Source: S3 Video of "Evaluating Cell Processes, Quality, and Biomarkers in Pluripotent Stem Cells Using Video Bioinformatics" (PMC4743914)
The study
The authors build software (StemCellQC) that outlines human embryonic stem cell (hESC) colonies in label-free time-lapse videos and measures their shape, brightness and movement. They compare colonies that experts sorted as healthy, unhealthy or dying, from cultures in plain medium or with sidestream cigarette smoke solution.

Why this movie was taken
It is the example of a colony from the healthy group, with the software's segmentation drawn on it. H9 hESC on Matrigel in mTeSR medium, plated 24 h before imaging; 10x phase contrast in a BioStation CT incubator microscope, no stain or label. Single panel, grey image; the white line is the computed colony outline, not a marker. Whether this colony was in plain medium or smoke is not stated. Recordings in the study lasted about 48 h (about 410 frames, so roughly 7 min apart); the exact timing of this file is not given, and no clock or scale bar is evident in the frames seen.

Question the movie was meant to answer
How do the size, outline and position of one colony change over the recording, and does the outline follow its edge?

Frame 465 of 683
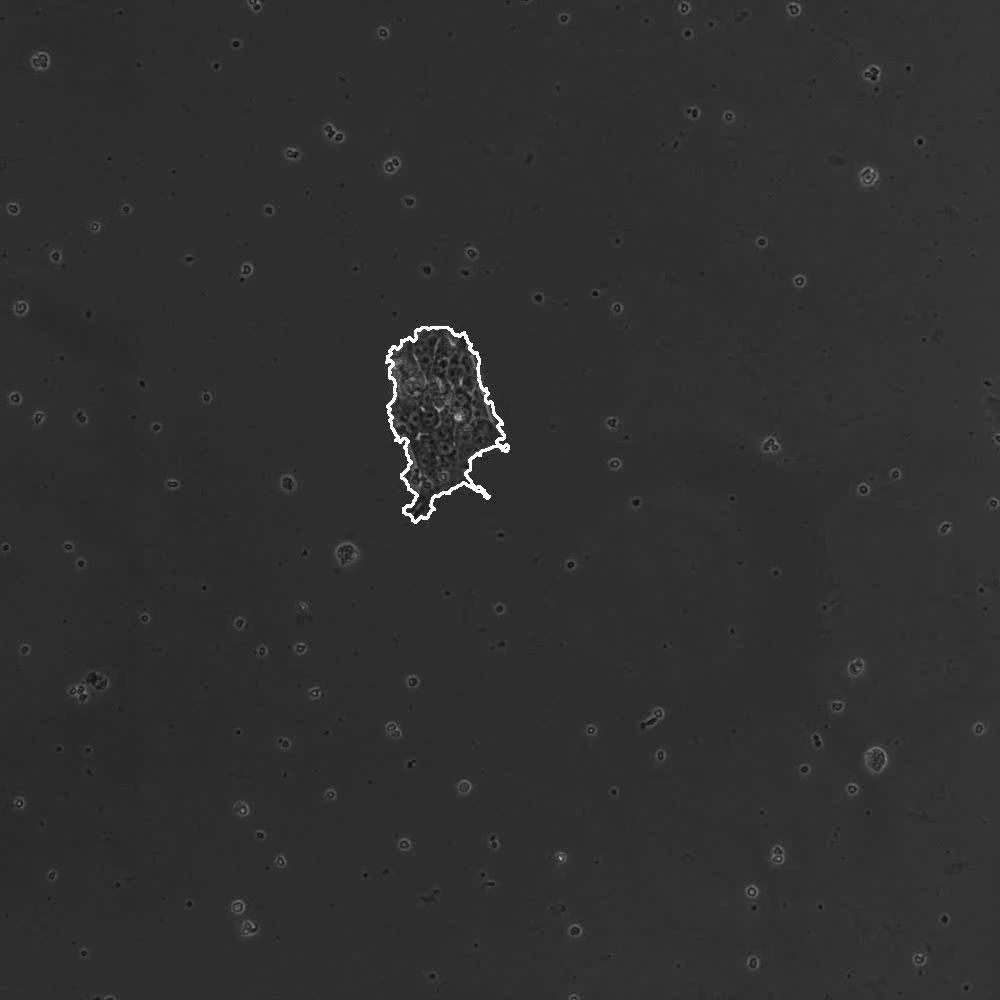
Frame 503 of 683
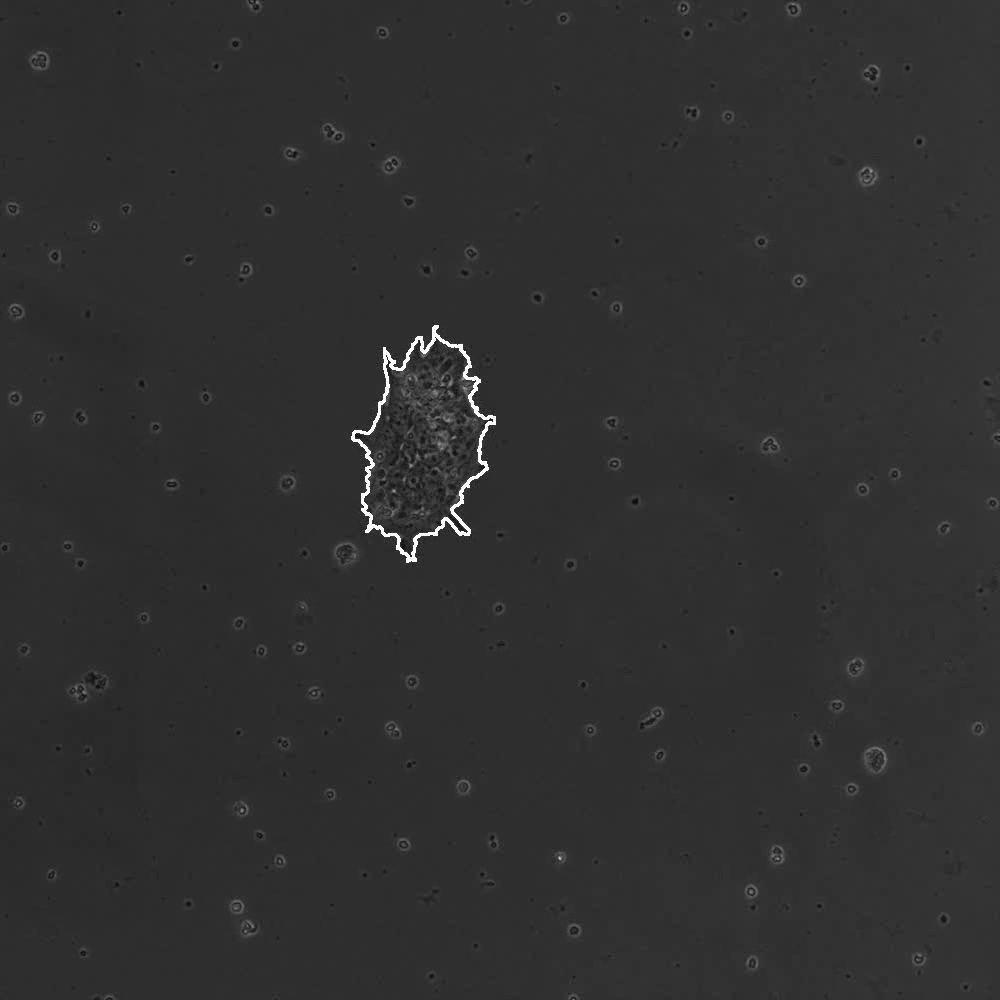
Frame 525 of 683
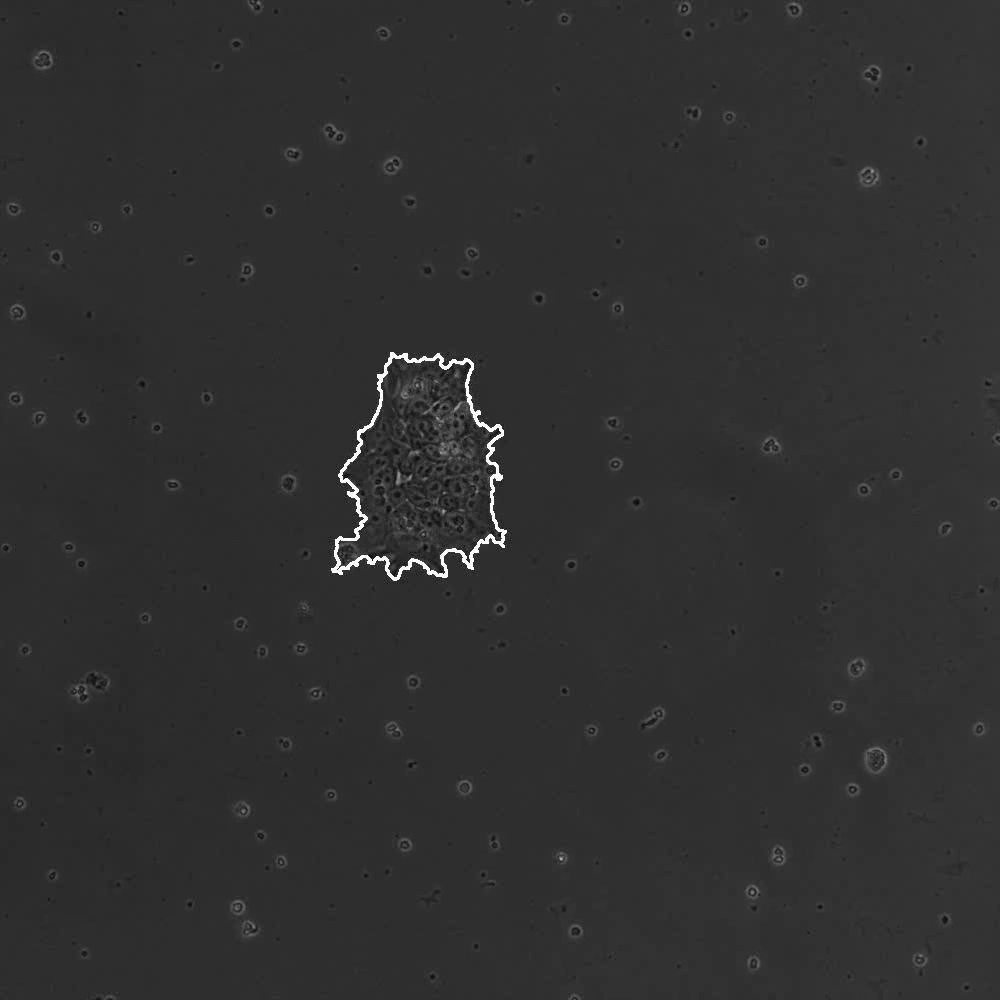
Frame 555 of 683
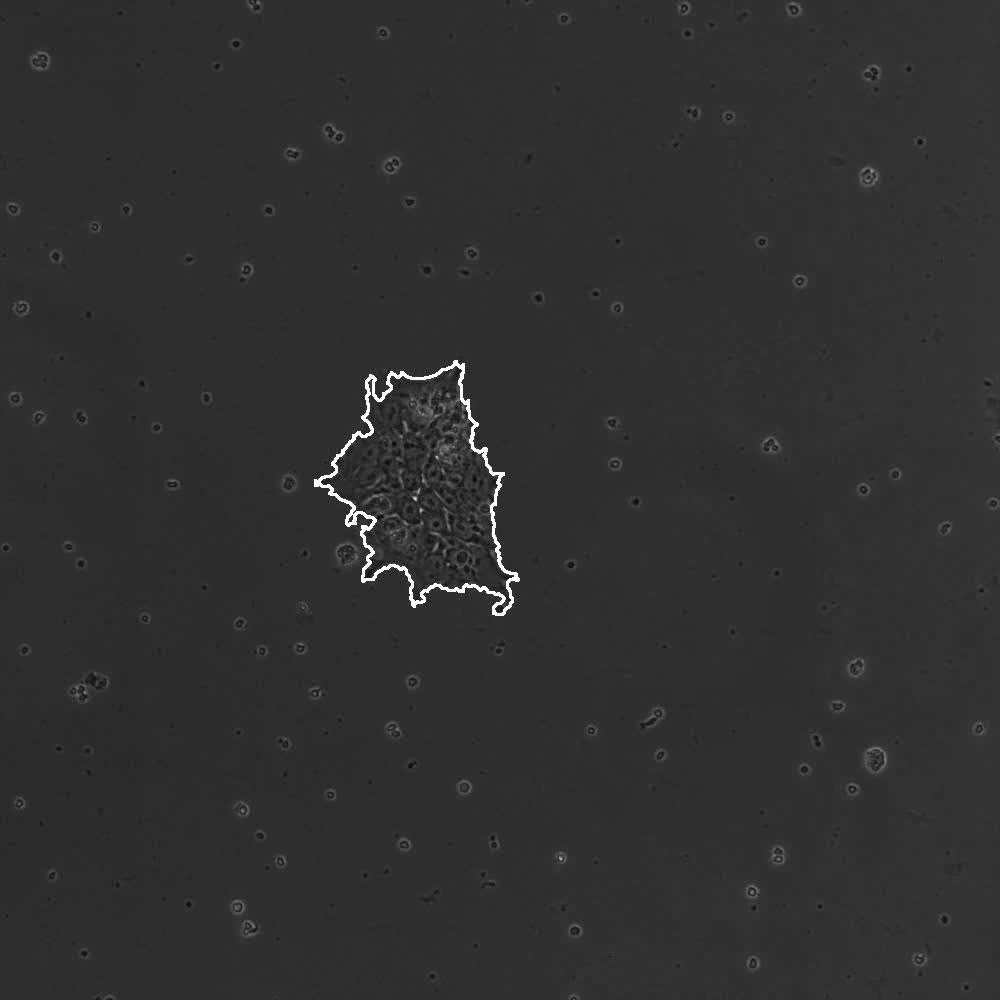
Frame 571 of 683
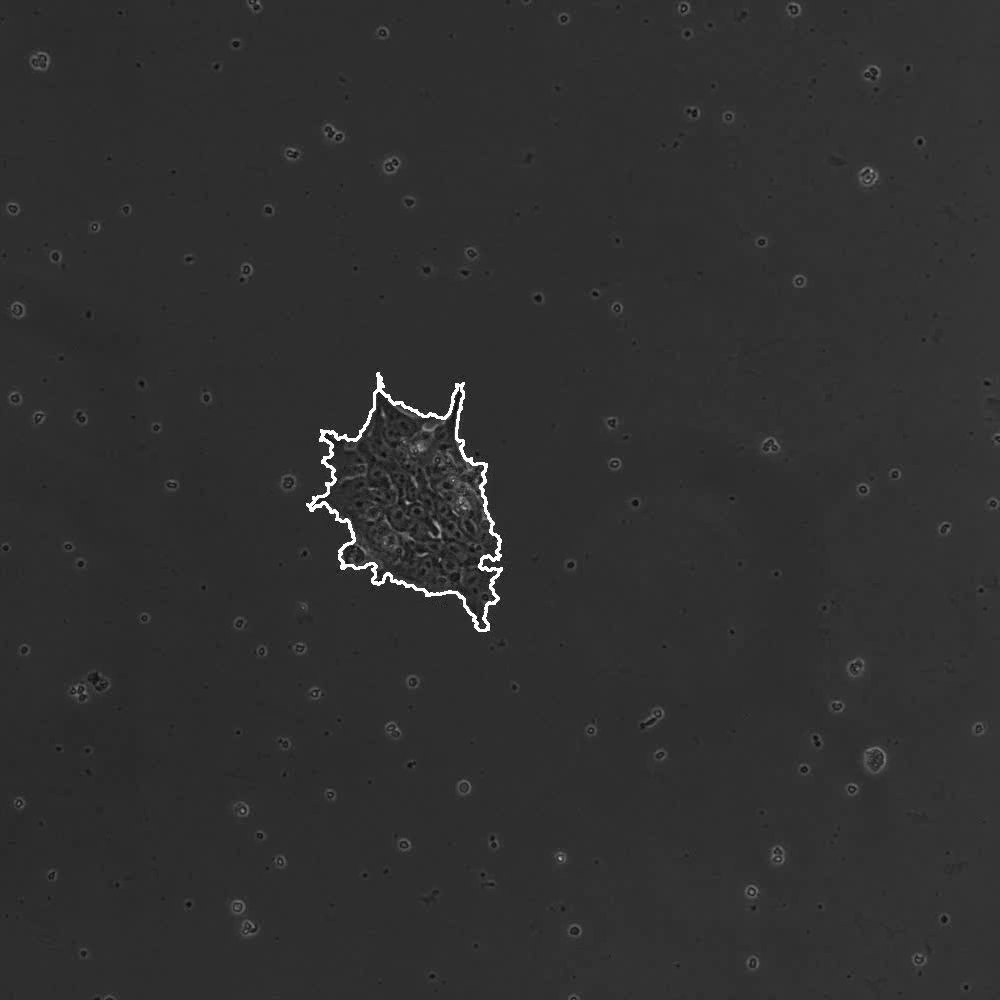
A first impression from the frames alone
Wandering gives way to persistent sliding in the same period that the sheet enlarges. Seen in frames: from about 123 to 465 the colony repeatedly reverses with little net progress. From 465 to 617 it slides steadily toward its lower side while it flattens and its footprint rises to the movie's maximum. My notes estimate net travel over path at about 0.8, against about 0.25 before, without higher speed. Background knowledge: hPSC colony motion is usually described as weakly persistent. Inference: a larger, flatter sheet may average many rim adhesions and so hold polarity longer. A local matrix gradient or chance could give the same single run.

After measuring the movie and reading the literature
A wandering stem cell colony slides straight once
One human stem cell colony that had travelled around a loop slid in a single direction for roughly a quarter of the film and spread to its largest size along the way, but the slide began before the last burst of spreading and shorter moves just as straight occurred when the colony was small.

What could not be tested comes first: whether size causes persistence. That needs many colonies with area separated from time, and force or adhesion imaging. Here there is one run in one colony, plus two other trackable colonies.

The straight slide itself is seen. I tracked the colony body without its protrusions; the background holds still to about 2 px. Between frames 465 and 617 the centroid moves 116 px, net over path 0.93 on a smoothed track, against 0.22 for 123-465. Texture inside the colony flows 106 px against 112 px of centroid shift, and the rear edge follows. So cells migrate, although the front half outpaces the rear at first and part of the shift just before and after the run is spreading. It is not faster than before.

The contrast is overstated. The earlier interval is over twice as long, which lowers net over path. In equal windows the earlier best is 0.67, and two half-length legs reach 0.92 and 0.95 at 8,700 and 14,200 px2; the early path is a loop of straight legs. Still, models of earlier or whole-track motion reach the observed best in only 0-2.5% of runs, so the run is unusually long for this colony, with the caution that the statistic was chosen afterwards.

Timing gives a mixed verdict on size. The run starts near frame 443, before the footprint's burst at 495-545, and slows while the colony is near its largest. But area had already doubled between frames 241 and 381, so a size effect is not refuted.

Other colonies leave it open too. S4 (healthy) and S5 (unhealthy) also run straight, and straightness rises with area in 3 of 3 colonies (Spearman 0.33-0.64). Area also rises with time; the main colony gives only p = 0.05 by circular shift; displacement does not follow area consistently; and S4 went out and back (0.17) at about 29,000 px2 while S5 at about 10,600 gave 0.78. S6 could not be tracked.

The source paper plots group-mean displacement and MSD, and MSD against area across colonies, and says large healthy colonies move little as they expand. I found no persistence within one colony there; some figures stayed unopened. The nearest paper, PMC11595361, reports meandering index and mainly superdiffusive motion for H9 and iPSC colonies on the same medium and matrix.

I read this as a spell of polarised migration of a known kind, overlapping with spreading. Adhesion averaging over a larger sheet is untested and, for these data, not needed.

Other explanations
(a) A larger, flatter sheet holds polarity longer (first reader; about 15%). The tests it needs (area separated from time across many colonies; traction or adhesion imaging) cannot be run here. For: straightness-area Spearman 0.44, 0.33, 0.64 (38-sample windows) and 0.51, 0.39, 0.62 (76-sample) in 3 of 3 colonies; area had doubled before the run. Against: confounded with time; main-colony circular shift p = 0.05 only; net displacement does not follow area consistently (38-sample Spearman -0.03, -0.53, 0.75); straightness-growth correlation weak to moderate (0.18, 0.27, 0.19; 0.38, 0.59, 0.07); no shared size: S4 at about 29,000 px2 gave 0.17, main at about 22,000 gave 0.93, S5 at about 10,600 gave 0.78. S4 and S5 areas come from a texture mask that reads roughly 20-70% larger than the outline mask in the main movie, so comparison is rough.
(b) Culture age or recovery from the early contraction, independent of size (about 10%): not separable from (a).
(c) Matrix or soluble gradient (about 5%): untestable with one colony.
(d) Chance with no change of state (about 7%): 0-2.5% in simulations, with after-the-fact choice of statistic.
(e) Mainly one-sided spreading of the outline (about 3%): contributes, but rejected as main cause by flow and rear retreat. (f) Stage drift (<1%): background shift within about 2 px.

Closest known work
PMC11595361 (opened in passages) is nearest: H9 and two iPSC lines on mTeSR1/Matrigel, whole colonies tracked; meandering index (net/path), velocity autocorrelation, mainly superdiffusive motion. Same: persistent colony runs on the same line, medium and matrix. Differs: mean persistence falls over 20-24 h and then stays low, and it is compared by phenotype; the passages I read do not tie it to area within a colony. What is left as new is only one colony's late straight run overlapping its enlargement, without an established link. PMC4743914 (source, opened): see above. PMC5428844 (search listing only): single and paired hESCs walk diffusively. PMC12077783 (search listing only): simulated clusters of wandering cells move persistently.

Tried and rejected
First full-frame script returned no output. Texture tracking of S6 did not complete, and outline filling of S6 failed by about frame 341 (area falls to about 1,000 px2): not used. Stage drift, duplicate frames and one-sided spreading as sole cause were tested and rejected. A shared size threshold for straight motion was looked for and not found. Five mechanism searches found no size-persistence result for stem cell colonies; absence from a title and abstract search is weak evidence.

